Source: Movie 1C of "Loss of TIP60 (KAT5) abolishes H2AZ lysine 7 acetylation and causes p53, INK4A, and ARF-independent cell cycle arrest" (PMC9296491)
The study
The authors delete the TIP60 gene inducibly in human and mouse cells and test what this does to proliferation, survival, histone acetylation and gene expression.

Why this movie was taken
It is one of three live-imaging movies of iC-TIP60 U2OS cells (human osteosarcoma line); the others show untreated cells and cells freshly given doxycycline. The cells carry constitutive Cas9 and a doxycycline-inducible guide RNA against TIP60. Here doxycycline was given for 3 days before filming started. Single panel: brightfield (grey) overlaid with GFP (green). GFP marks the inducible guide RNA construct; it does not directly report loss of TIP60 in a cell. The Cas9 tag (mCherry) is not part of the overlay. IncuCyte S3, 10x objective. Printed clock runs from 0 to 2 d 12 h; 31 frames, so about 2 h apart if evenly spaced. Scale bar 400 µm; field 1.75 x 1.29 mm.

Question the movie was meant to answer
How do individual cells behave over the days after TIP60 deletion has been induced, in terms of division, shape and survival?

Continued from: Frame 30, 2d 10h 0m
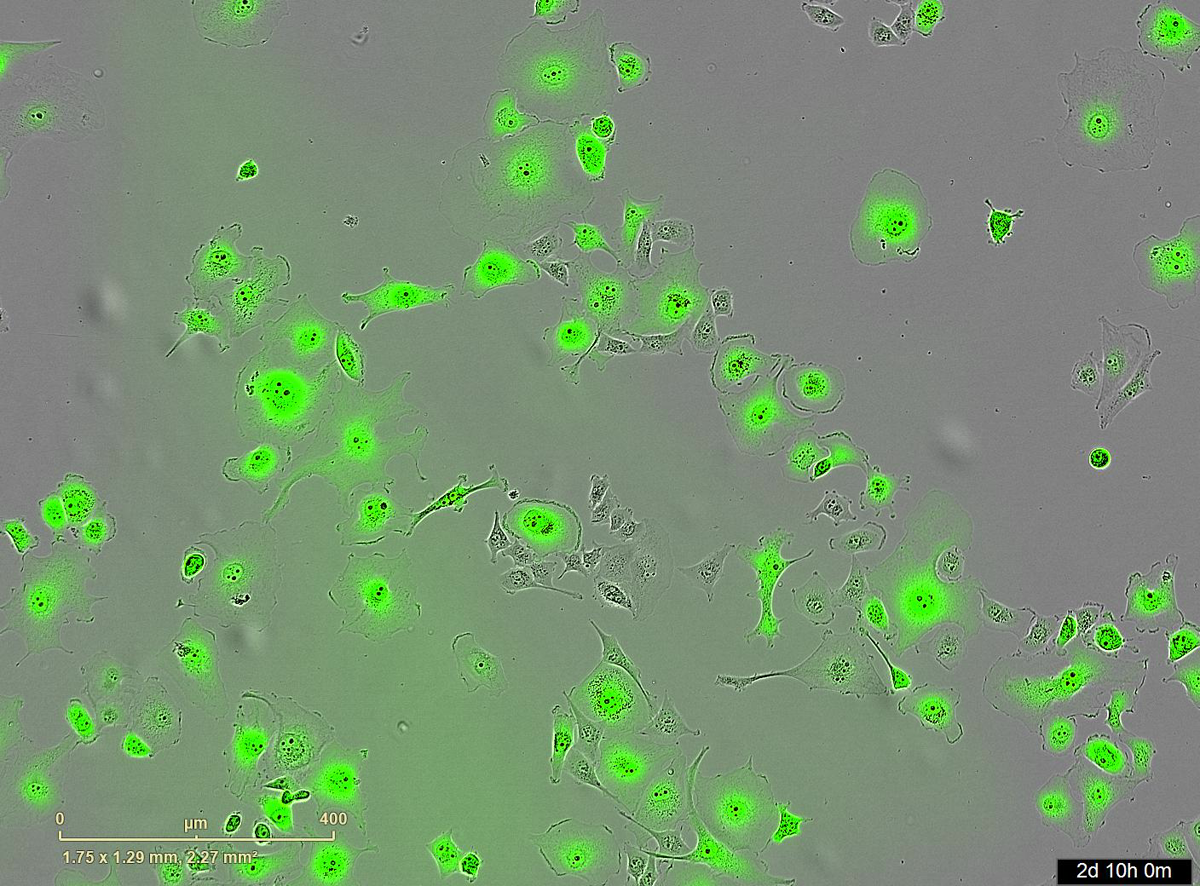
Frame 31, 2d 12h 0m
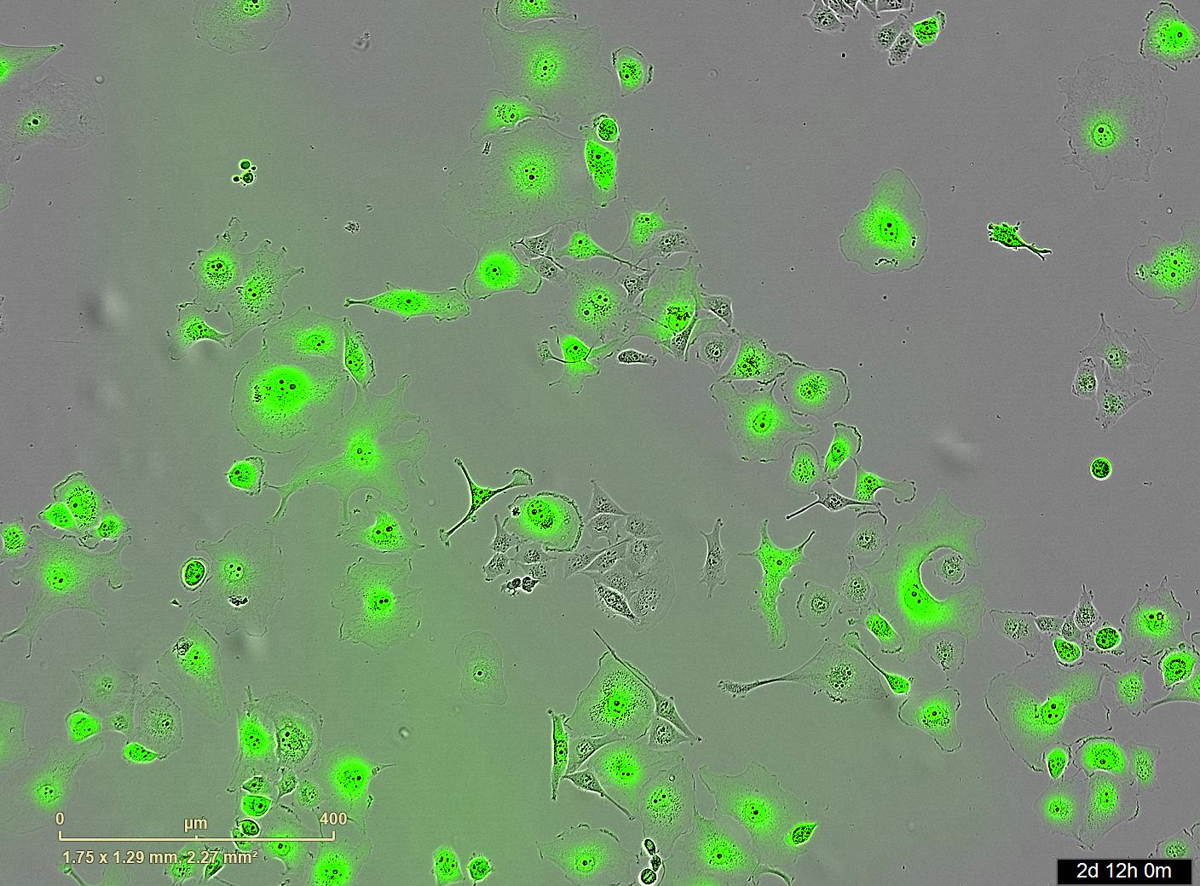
The induced population ends as a mixture of cycling faint cells, large undivided cells and occasional deaths. It has less than doubled, from about 80 cells to about 145, whereas untreated cells in the companion film increase at least eightfold over the same 60 h. The compact chain beside the central GFP-bright cell has re-spread into polygonal cells, supporting a third round of division. A few dense bodies remain at the clone's edge and others near the bottom centre, with mitosis or death open.

At the upper left, a GFP-positive cell that had been spread and attached for two days, then contracted over the last six hours, breaks into several rounded bodies, probably by apoptosis. The isolated round cell at the right survives intact after twelve hours, so prolonged rounding need not lead quickly to death.

The broad lower-right cell withdraws its lamella around a faint neighbour, forming a deep bay and showing local contractility without division. At the far right, the captured body now lies near its host's nucleus, favouring engulfment and inward transport. Long-lasting growth without division fits impaired cycling after TIP60 editing, but this film cannot show which cells lost TIP60.

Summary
These osteosarcoma cells grow by alternating adhesion and crawling in interphase with brief rounding for mitosis. Constitutive Cas9 needs enough guide RNA to edit TIP60, and existing protein and chromatin marks must then decay, so loss probably arrives unevenly. After three days of induction, most cells attached and spread during the first 8 h. Divisions occurred from the start, often completing within about 4 h. The population then diverged. Small GFP-faint cells divided in waves: the three around one GFP-bright cell became six by 34 h and about ten by 44 h, then probably divided again at 58–60 h. Many GFP-positive cells instead grew broad and stayed single, some for over 30 h, while retracting, respreading and moving, so actin and adhesion control persisted. Some GFP-bright cells also divided, at 10–12, 18–20, 26–28, 40–44 and 48–52 h. One pair of GFP-positive sisters, born at 8–10 h, merged into a lasting binucleate cell at 30–32 h. Deaths were sporadic, the clearest being fragmentation at 14 h and at 60 h, and several apparent deaths proved reversible.

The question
The movie answers this largely when set beside its untreated companion. Here about 80 cells become about 145 in 60 h, less than one doubling; untreated cells increase at least eightfold and mostly stay small. Individual fates explain the gap: some cells divide repeatedly, many enlarge and flatten without dividing, and few die. The broad cells near the upper-right corner, in the upper centre and at the lower right remain single to 60 h, while faint cells multiply around them. This fits slowed or arrested proliferation with survival, rather than rapid killing, after TIP60 editing. The link to TIP60 in any one cell is not shown, because GFP marks the construct and is present in untreated cells too, and some GFP-bright cells still divide.

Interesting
1. GFP-faint cells gain share, with waves about 10–16 h apart, close to or somewhat faster than untreated cells, which double in 20 h or less. They may have escaped editing through low guide expression (moderately likely). GFP brightness may also be partly a result of not dividing: nuclear GFP in the broad upper-right-corner cell rises about sixfold between 8 and 60 h as the cell widens to about 160 µm. Sort by GFP, sequence the TIP60 locus and stain for TIP60.

2. Broad cells keep growing without mitosis. This could be G1 or G2 arrest, senescence or endoreplication. In other cells, excess size itself raises p21 and leads to mitotic failure and permanent cell-cycle exit (PMC10659931). I am confident of the prolonged non-division, not of its cause. Combine FUCCI imaging with EdU, DNA content and senescence markers, then re-express wild-type or catalytically dead TIP60.

3. Some divisions may fail. The merged sisters point to unfinished abscission (fairly likely; fusion is the alternative). In the companion confocal film of doxycycline-treated cells, one cell stays round with condensed chromosomes for about 4.5 h, then re-spreads without dividing. Such slippage would also produce large undivided cells, but these are single examples. Separately, a GFP-bright cell at the right stays small all film and is round from 48 to 60 h without dividing or fragmenting. Image chromatin and midbodies at 5 min intervals, stain for phospho-H3 and annexin V, and count binucleate cells with and without doxycycline.

